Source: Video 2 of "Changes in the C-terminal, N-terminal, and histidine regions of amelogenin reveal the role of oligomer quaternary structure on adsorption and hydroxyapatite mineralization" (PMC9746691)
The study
The authors remove selected charged or histidine residues from amelogenin, a tooth-enamel matrix protein, and test how each variant interacts with hydroxyapatite (HAP), the enamel mineral, and affects its formation. This is a cell-free system using purified recombinant protein.

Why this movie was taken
It is one of a series comparing the wild-type protein (rpM179) and five variants at the same concentration. The variant here, SEKR, lacks four N-terminal residues (S16, E18, K24, R31). In situ atomic force microscopy images the (100) face of a single HAP crystal in 15.6 µg/ml protein, 25 mM Tris-HCl, pH 8.0, at ambient temperature. Single panel, no fluorescent marker; colour presumably shows surface height (brighter is higher), but no colour scale is given and it may differ between frames. Time zero is protein injection; the printed clock runs from 0 to 95.85 min over 37 frames. Scale bar 200 nm.

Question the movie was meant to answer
How does the crystal surface look over time after this variant is injected, and how, if at all, does it change?

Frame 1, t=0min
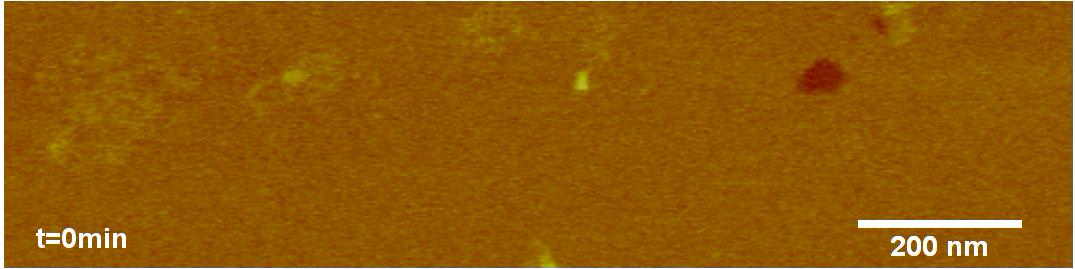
Amelogenin, secreted by ameloblasts, is the main protein of developing enamel matrix. It assembles into oligomers and nanospheres and, in other work, binds the side faces of apatite crystals, where it is thought to help control their elongated growth. This cell-free system reduces that to purified protein meeting one hydroxyapatite (100) face. SEKR lacks three charged residues near the N-terminus (E18, K24, R31) and S16, the serine that is phosphorylated in native amelogenin [PMC9850436]; recombinant protein made in bacteria would normally lack that phosphate anyway. The test is whether losing these residues alters binding or assembly on the mineral. The listed buffer contains no added calcium or phosphate, so slow dissolution of the crystal is also possible.

At injection, the crystal face is mostly smooth, with no continuous layer of protein particles visible. It carries one depression about 60 nm across, and a much smaller one beside a raised patch; these are probably pits in the mineral, although gaps in a thin uniform film would look similar. The faint, lacy raised patches and few compact higher particles could be residues already on the crystal or the first adsorbed protein; height alone cannot identify them. New particles would indicate adsorption, whereas widening of the pit would suggest dissolution or film loss.

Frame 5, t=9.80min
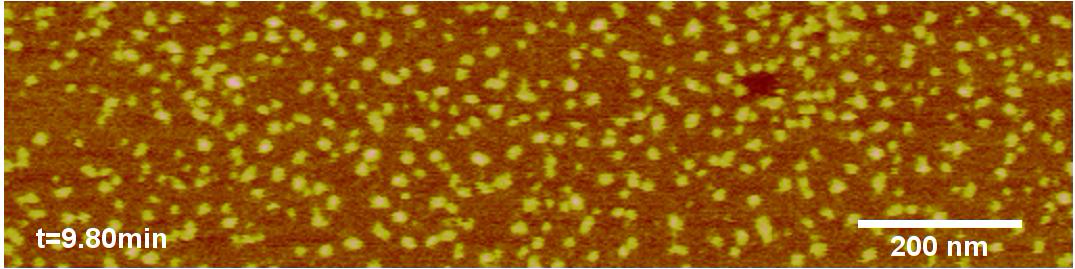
SEKR adsorbs quickly onto the apatite face, so losing these four residues does not abolish binding. Scattered particles are present by 1.98 min, and far more at one edge of the field than the other, probably because those rows were scanned later, with protein arriving during the scan. The population is dense by 4.73 min and still rising clearly: on the same mineral, coverage grows from about 11% to 19% by 9.80 min and particle number by about 40%. Landing is patchy, since the broad lacy patch present at the start gains less than half as much protein as mineral elsewhere, so contaminant release from it is an unlikely source and it may resist binding.

The particles are roughly 12–15 nm wide, though the tip broadens them, and are probably small amelogenin oligomers rather than monomers or large nanospheres. About 94% of those present at 4.73 min are still in place at 9.80 min, indicating stable attachment. New particles fill gaps, and most isolated older ones also become broader and slightly taller, as if recruiting protein, although a blunter tip would look similar. Bare mineral remains between them, so there is no continuous film.

Particles also line the pit rim, about as densely as on nearby mineral, so the step edge is not clearly a preferred site. The open pit area shrinks to roughly half its starting value, probably because protein covers its edges, which argues against appreciable dissolution so far.

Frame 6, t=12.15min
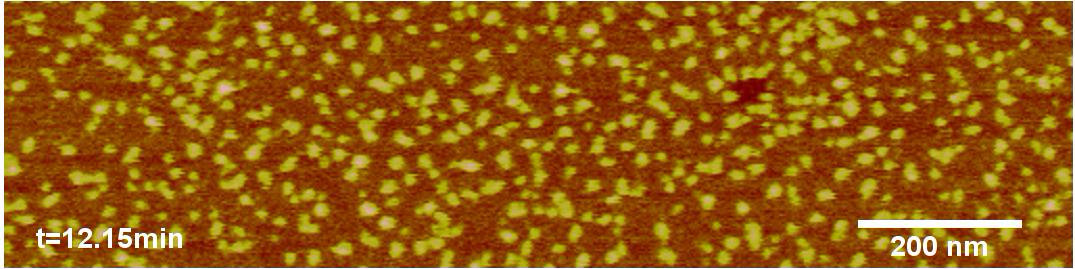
SEKR is still adsorbing onto the apatite face, while the population already there largely stays in place. Once the common drift of the whole field is discounted, about 92% of particles keep their positions, including a closely spaced pair that neither merges nor separates. Over about 2.4 min, then, the bound oligomers show little lateral movement or detachment, although exchange of individual protein molecules within a particle would be invisible.

Particles appear on previously bare mineral far more often than they vanish, about 20 against 3 in the area compared, and coverage rises from about 19% to 24%. Protein or small oligomers are therefore still landing, with no plateau yet. Most isolated particles also look slightly broader, about 14 to 16 nm, while their height barely changes. They may be gaining subunits at their edges, but a temporarily blunter tip could broaden them too. Much mineral remains bare, and no second layer is seen. The pit has not widened and stays lined with particles, so dissolution remains undetectable.

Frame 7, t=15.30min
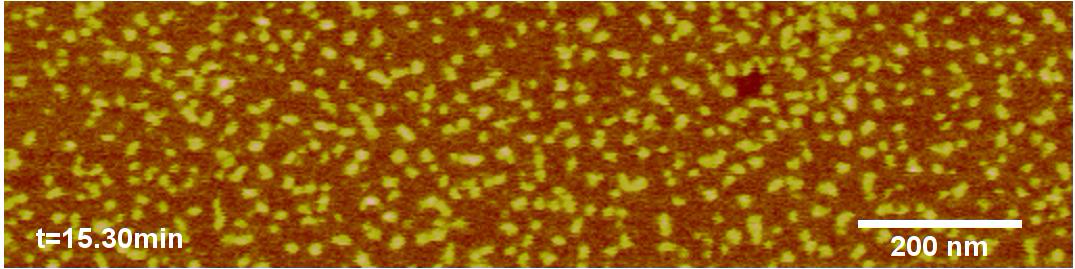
SEKR keeps landing on the apatite, and the population already bound is not completely static. Particle number rises by about a tenth, with some 20 appearing on bare mineral in the area compared against 6 that vanish. Most particles keep their neighbours after drift is discounted, so attachment to the apatite remains stable over these 3 min. A minority change shape or spacing by several nanometres: one L-shaped cluster now appears as two separate particles, a nearby round particle is elongated and two-lobed, and two formerly distinct neighbours now touch. This slightly qualifies the earlier picture of fixed oligomers. Weakly held subunits probably shift, detach or join nearby, although tip contact or scan noise could produce some of these changes.

Several of the new particles are small and low, and one faint particle is larger, suggesting continued landing of protein or small oligomers. There is no general increase in particle size; isolated particles even look slightly narrower, so total coverage barely changes. There is no second layer, and bare mineral persists. The pit keeps about the same size with particles on its rim, so dissolution is still not evident.

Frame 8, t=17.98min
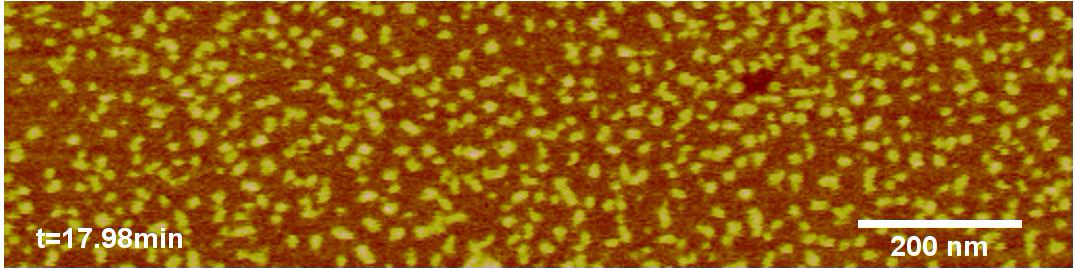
SEKR continues to fill in on the apatite, alongside local remodelling of the bound layer. After allowing for drift of about 10 nm, nearly every particle keeps its neighbours, so most oligomers have stayed attached for these 2.7 min. Coverage rises from about 23% to 26%, and particles appear on bare mineral several times more often than they disappear.

Protein is also gained at a few sites that already held faint, low particles: one beneath a larger cluster is now a distinct, higher particle, and two others are more pronounced. These probably began as monomers or very small oligomers that recruited protein from solution, although they could also have become less mobile and easier for the tip to record. Another low particle has shrunk, so not every small one grows. An elongated particle has become compact, and a small one now touches its larger neighbour, consistent with subunits shifting locally, though tip contact could contribute.

Bare mineral persists with no second layer, and the pit has not widened, so dissolution remains undetectable.

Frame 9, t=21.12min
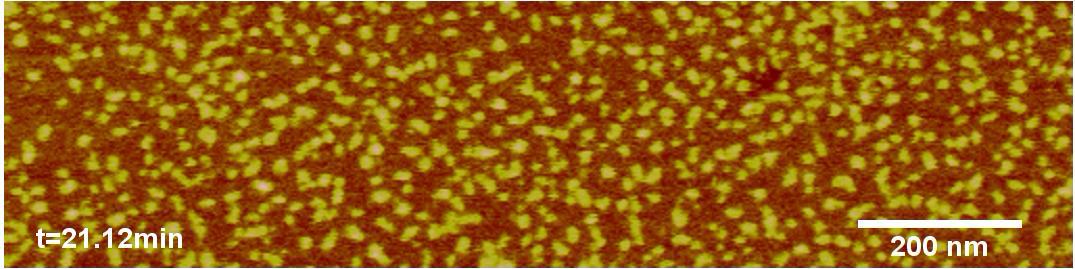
SEKR is still filling in its layer on the apatite, both by landing on bare mineral and by building up small, weakly bound deposits. Coverage rises from about 26% to 29%, with about 17 particles appearing on bare mineral in the area compared and only one lost. After about 14 nm of drift is discounted, nearly all the larger particles keep their neighbours. In one well-resolved patch, three separate low particles are each broader and higher than 3 min ago, which strengthens the idea that monomers or small oligomers recruit protein from solution. Better immobilisation of the same molecules could also make them look larger.

Two small particles appear on previously bare mineral there, one against a taller neighbour and one beside an elongated particle. Nearby, one low particle has faded and the lower half of a two-part cluster has become irregular, so some rearrangement accompanies the gains. The already large particles do not clearly grow, suggesting a limit on oligomer size.

Bare mineral persists without a second layer. The pit looks slightly smaller, perhaps from protein at its rim, again arguing against dissolution.

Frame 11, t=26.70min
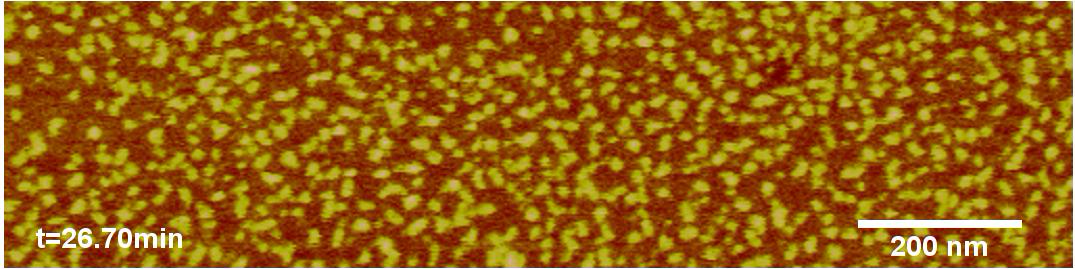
SEKR is still thickening its single layer on the apatite sideways, by adding protein in the gaps rather than on top. Particles are modestly denser overall than at 21.12 min. In one resolvable patch, a small particle is present by 24.07 min on mineral that was bare, and by 26.70 min it touches a larger neighbour; another appears between existing particles only in the last frame. Landing beside bound protein suggests that attraction between amelogenins, as well as mineral binding, may help hold newcomers.

Most particles keep their neighbours once drift of roughly 15 nm is discounted, but some change outline: a large round one becomes triangular and an elongated one broadens, probably as subunits shift or are added. Some contacts are brief, since one pair touches at 24.07 min and is separate again by 26.70 min. One faint cluster remains low throughout, so small particles do not inevitably grow.

The pit looks slightly narrower, which again favours protein at its rim over dissolution.

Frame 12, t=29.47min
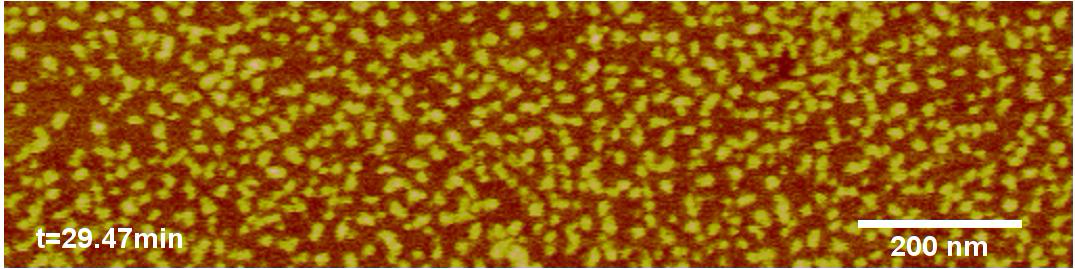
SEKR is now mainly rearranging within its bound layer, with little net gain in coverage. Once drift of roughly 9 nm is discounted, most oligomers keep their neighbours, so their anchorage to the apatite holds while contacts between them change.

A branched cluster shows this best: one arm has separated from the stem and now lies against a higher particle, the side branch is more clearly divided from the stem, and a neighbour has joined more broadly at its base. Nearby, a small free-standing particle now touches a larger one, an elongated particle has pinched into two lobes, and another is shorter. Such make-and-break contacts suggest that bonds between oligomers are weaker than their hold on the mineral, although tip drag could exaggerate outline changes.

One faint spot has become a distinct particle, while a partner of a former pair has faded, so local gains and losses roughly offset each other. Bare mineral persists, no second layer is evident, and the pit has not widened.

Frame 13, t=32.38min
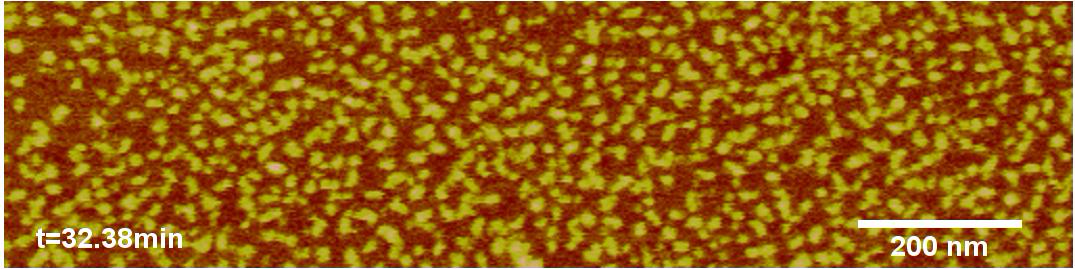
SEKR continues to exchange contacts within its bound layer and adds a little protein beside existing particles, with no sign of a new phase. After roughly 6 nm of drift is discounted, most oligomers keep their neighbours, so their hold on the apatite still outlasts many of their contacts with one another.

Near the pit, a hooked cluster has separated into an upper arc and a lower particle, and a touching pair has come apart. Farther away, two previously distinct particles now form one elongated body. Splitting and joining thus occur together, probably as subunits shift or loose contacts break and reform, though tip drag may contribute.

Two small free-standing particles look broader, and a faint one now lies beside an elongated particle that has become two-lobed. This fits limited recruitment from solution or transfer from neighbours, which height cannot distinguish. Bare mineral remains, no second layer is evident, and the pit shows no clear widening, so dissolution is still undetected.

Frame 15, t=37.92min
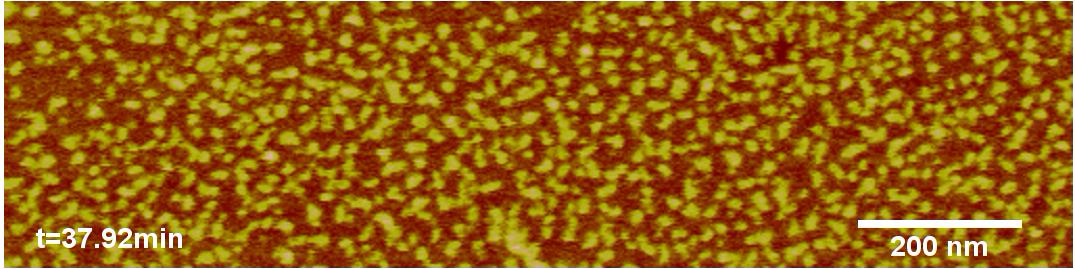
SEKR stays attached to the apatite while its oligomers keep swapping partners, with no clear net gain in coverage. Once about 14 nm of drift is discounted, most particles keep their neighbours, so the layer is being rearranged rather than replaced.

One loose chain comes apart in steps: its upper arm has separated by 35.07 min, and its lower arm detaches by 37.92 min and now leans toward the cluster below. The middle particle remains near its original site and looks rounder and broader. That cluster has itself bridged an elongated particle and a neighbouring V-shaped group, while a small free-standing particle now touches the detached upper arm. Breaking and joining within one small neighbourhood suggests that subunits shift between nearby oligomers, though short moves and tip drag would look alike.

The sparser area far from the pit has not filled in, so exposed mineral alone still does not drive binding. No second layer forms, and the pit shows no widening that would indicate dissolution.

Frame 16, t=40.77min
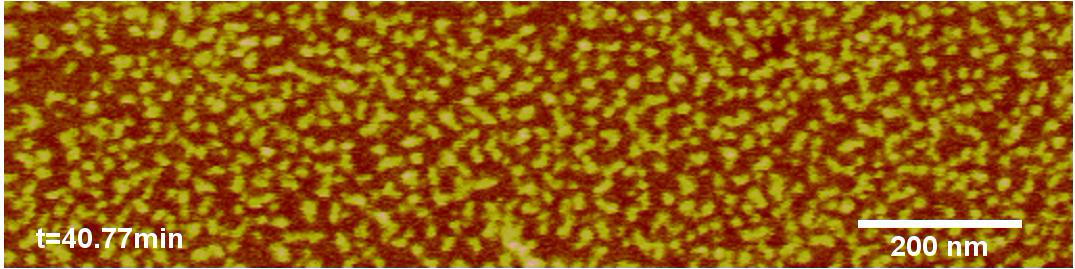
SEKR is now adding protein in the sparse region far from the pit, mostly by strengthening weak deposits that were already there. Once about 8 nm of drift is discounted, the larger oligomers keep their neighbours. A faint spot beside an L-shaped particle is now distinct, as is another lower down, where scan streaks had suggested loosely held protein moving under the tip; these probably recruited molecules or became better anchored. A small particle also appears on previously bare mineral beside a tall one, whereas another faint spot nearby stays low.

This slightly qualifies my last note: the sparse region does still accept protein, but slowly, and its barest part remains empty.

Partner exchange continues. Three small particles are now linked in a chain and two neighbouring clusters have closed around a small gap, while the outer arm of a hooked cluster has broken away. There is no second layer, and the pit has not widened.

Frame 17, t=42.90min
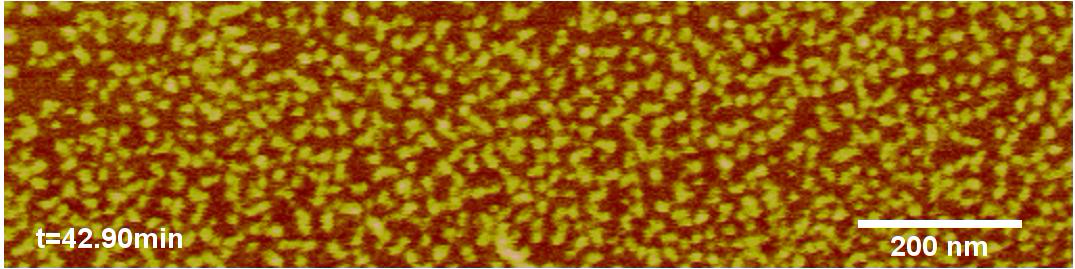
SEKR stays firmly held on the apatite while contacts between its oligomers continue to break and re-form, with little net gain in coverage. Once about 9 nm of drift is discounted, most particles keep their neighbours.

The contacts made by 40.77 min prove temporary: the two clusters that had closed around a small gap have opened again, leaving an upper particle, an elongated body and a separate side arm. Nearby, an oligomer has pulled clear of its elongated neighbour, while two other adjacent particles have fused into a V-shaped cluster. Such reversals within 2 min favour weak, short-lived protein contacts over progressive assembly into larger aggregates, although tip drag may contribute.

Two low spots appear on previously bare mineral and a barely visible one is now distinct, so a little protein probably still lands or moves in from neighbours. The barest part of the sparse region remains empty. There is no second layer, and the pit has not widened.

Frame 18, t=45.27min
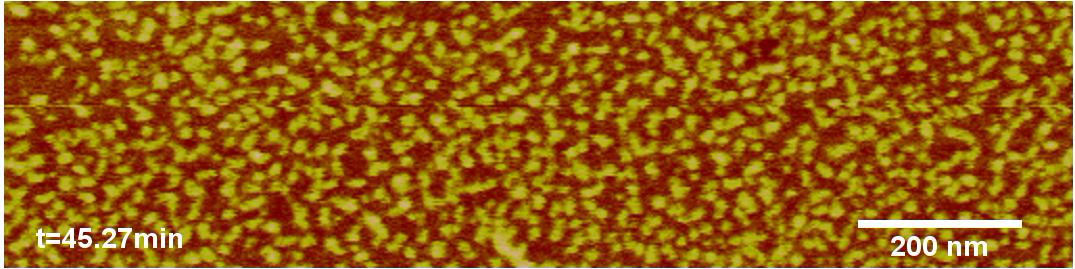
SEKR's layer mainly rearranges on the apatite in this interval, with any gain in coverage too small to separate from scan noise. Two scans this close together cannot show whether it has reached a plateau. After discounting uneven drift of up to about 13 nm, most particles keep their neighbours, so the mineral still holds the layer.

In the sparse region, one particle that had touched the oligomer below it has moved about 5 nm and now lies against the cluster above, a direct partner swap. A rounded particle nearby has become several smaller lobes that almost bridge to an elongated cluster, suggesting that its subunits have loosened and spread. A two-lobed cluster looks compact and a small neighbour has nearly faded, but a disturbed scan line crosses here, so tip contact may account for both.

The barest patch gains at most one faint spot, too weak to count as adsorption. No second layer forms, and the pit has not widened, so dissolution remains undetected.

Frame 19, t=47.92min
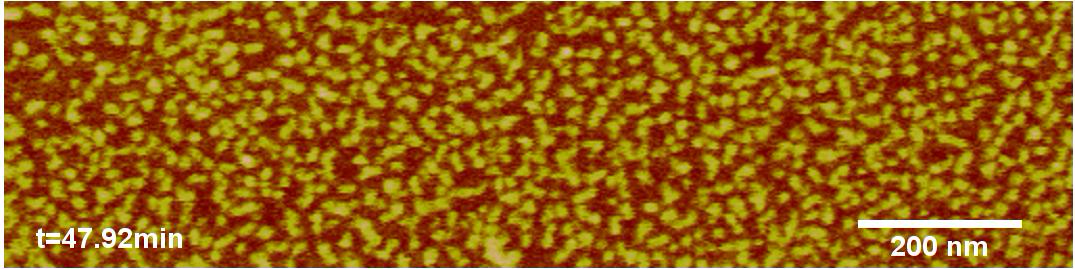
SEKR's layer on the apatite is being rearranged and, slightly, still built up. Once about 11 nm of drift is discounted, most oligomers keep their neighbours. Coverage on the same mineral rises from about 39% to 41%; that is close to the scan-to-scan scatter, but particles appear on bare mineral more often than they are lost.

One neighbourhood shows contacts tightening and loosening side by side. Two particles that scan streaks had loosely bridged at 45.27 min are now one continuous elongated body, as if mobile protein between them has settled or been recruited. Just above, the column next to a long oligomer has resolved into two particles, and a diagonal chain has lost contact between its arm and its outermost particle. A rounded oligomer has elongated. A tall particle has become lower as it merged with the low one beside it, suggesting that its subunits spread, though a small change in tip or height scale could also lower it.

One weak spot is now distinct, while a nearby cluster has broken into fainter pieces. No second layer forms, and the pit has not widened.

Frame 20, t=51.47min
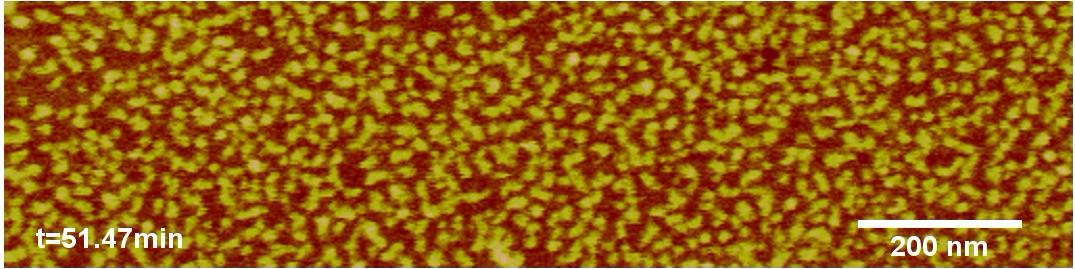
SEKR is still trading contacts within a layer that stays anchored to the apatite, with a net gain of only a few percent. Once drift of about 13 nm is discounted, most oligomers keep their neighbours. Coverage edges up from about 41% to 42–43%, and slightly more separate peaks are resolved.

Joining and splitting again occur side by side. Two adjacent particles now form one elongated body, and a small particle has joined the cluster above it. Meanwhile, the lower end of a column has pinched off, and a branched cluster has opened into an arc with a separate particle beneath. A tall, bar-like oligomer has become lower and two-lobed, suggesting that its subunits spread or some left, although a tip change could also lower it.

The clearest local gains are at the weak arm of an elongated particle, now a distinct rounded oligomer, and at the edge of the barest mineral, where a faint spot is more distinct. A faint neighbour of the elongated particle is no longer separate, so it probably merged there, meaning growth at one site need not require new protein from solution.

The sparsest mineral remains largely bare, no second layer forms, and the pit shows no widening.

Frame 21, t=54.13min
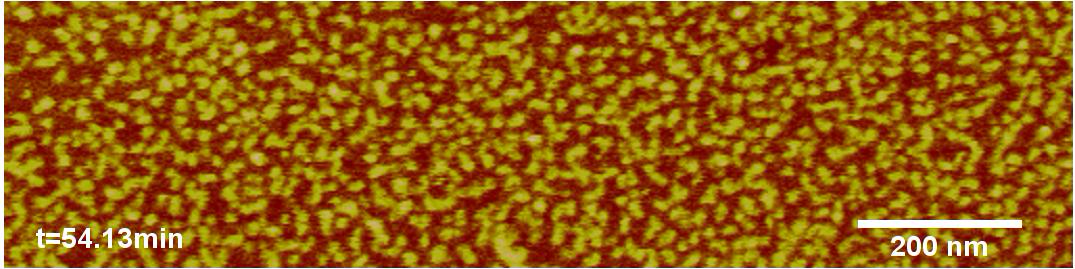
SEKR is still remodelling contacts within its anchored layer, with no clear net gain in coverage. Once about 9 nm of drift is discounted, most oligomers on the sparse part of the apatite keep their neighbours.

Joining is clearest where a weak particle above an elongated one has merged with it into a single boot-shaped body, with a faint bridge toward the next oligomer. Just below, a rounded particle has flattened into a low strip that reaches its neighbour, as if its subunits spread or some left. Meanwhile, one oligomer has pulled clear of a diagonal chain and another from the end of a branched cluster.

Two weak deposits have become distinct: the faint end of an arc is now a compact, separate particle, and a small neighbour is broader. Recruitment from solution or transfer of nearby subunits could explain both. Another small, low particle between the larger ones has barely changed, so growth remains selective. There is no second layer, and the pit shows no clear widening.

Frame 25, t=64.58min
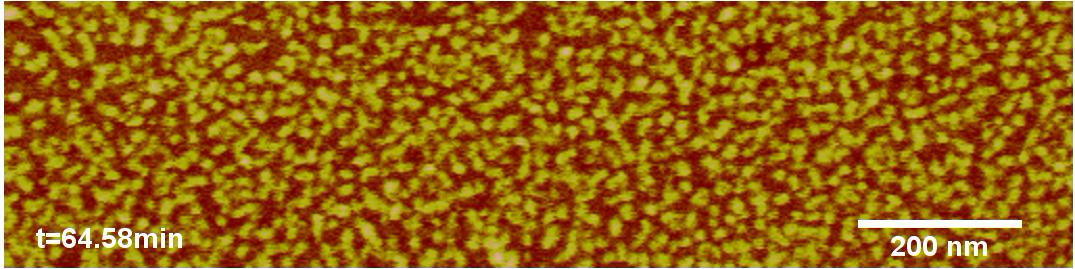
SEKR is still adding or consolidating protein at a few weak sites, while the rest of its layer stays anchored to the apatite. Once about 15 nm of drift is discounted, the larger oligomers in the sparse region keep their neighbours over these 10 min.

The clearest gain is a faint deposit at the edge of the barest mineral: still low at 56.75 min, it is a compact, tall particle by 59.92 min and stays so through 64.58 min. That persistence favours recruitment of protein, or firmer anchoring, over scan noise. Nearby, a weak irregular particle rounds up by 56.75 min and then holds its shape, as if loose subunits had packed together.

Other contacts remain reversible. One chain joins by 56.75 min, loosens by 62.23 min and is partly reconnected by 64.58 min, while two separate particles above it end as one elongated body. Much of the sparse patch stays bare, no second layer forms, and the pit has not widened.

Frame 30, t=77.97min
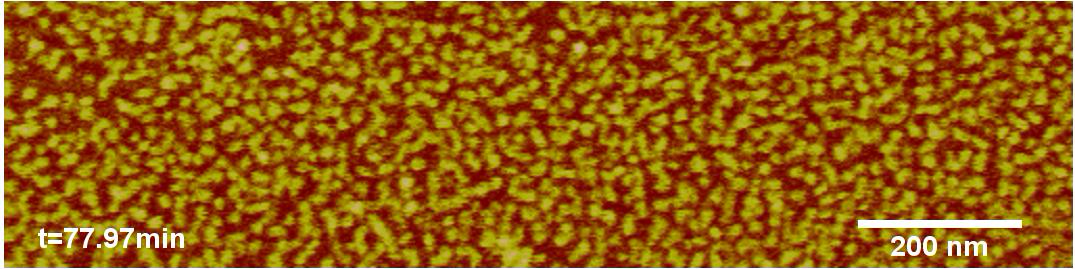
SEKR remains in a steady state on the apatite: over these 13 min its oligomers stay anchored and keep changing contacts, with no clear net gain in coverage.

The sparse region shows how reversible those contacts are. An elongated particle extends a tail by 67.80 min, links into an arc with its neighbours by 75.47 min, and is compact again by 77.97 min. A branched column separates from its upper arm, then reconnects. Nearby, two long bodies meet in a V and end as shorter pieces, so chains do not keep lengthening. A weak pair does become a more distinct, two-lobed oligomer, probably through subunit packing or limited recruitment.

An isolated small particle fades and sharpens repeatedly without growing or leaving. Some brief gains and losses in my earlier notes may therefore have been fluctuations in mobility or tip contact. No second layer forms. The pit is harder to make out but has not widened, so dissolution remains undetected.

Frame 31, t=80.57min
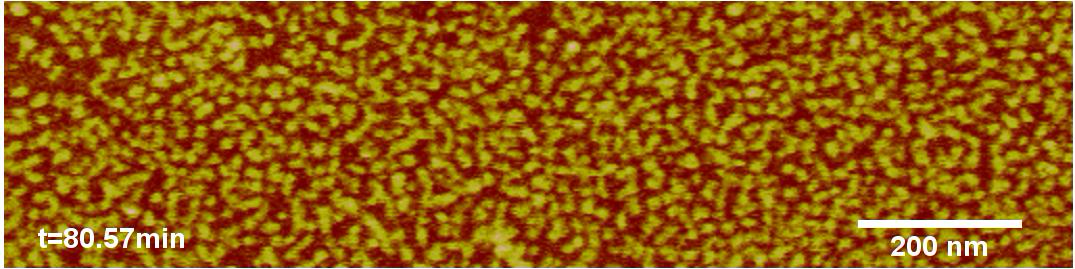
SEKR still holds its place on the apatite while its oligomers swap partners, with no net gain in coverage. Once drift of roughly 10–15 nm is discounted, most particles in the sparse region keep their neighbours.

The clearest exchange is at a branched column: its stem has nearly parted from the body above, bent into a hook, and now bridges thinly to the oligomer below, which has itself shed its far end as a separate particle. Nearby, two particles have joined into a bent body, and the right-hand member of an arch has fused with its top. A weak, irregular oligomer has become broader and rounder, while another farther down has become low and divided in two, so consolidation and loosening offset each other, though tip contact could alter these outlines.

The isolated small particle has faded again, which supports fluctuating mobility over steady growth. No second layer forms, and nothing indicates dissolution.

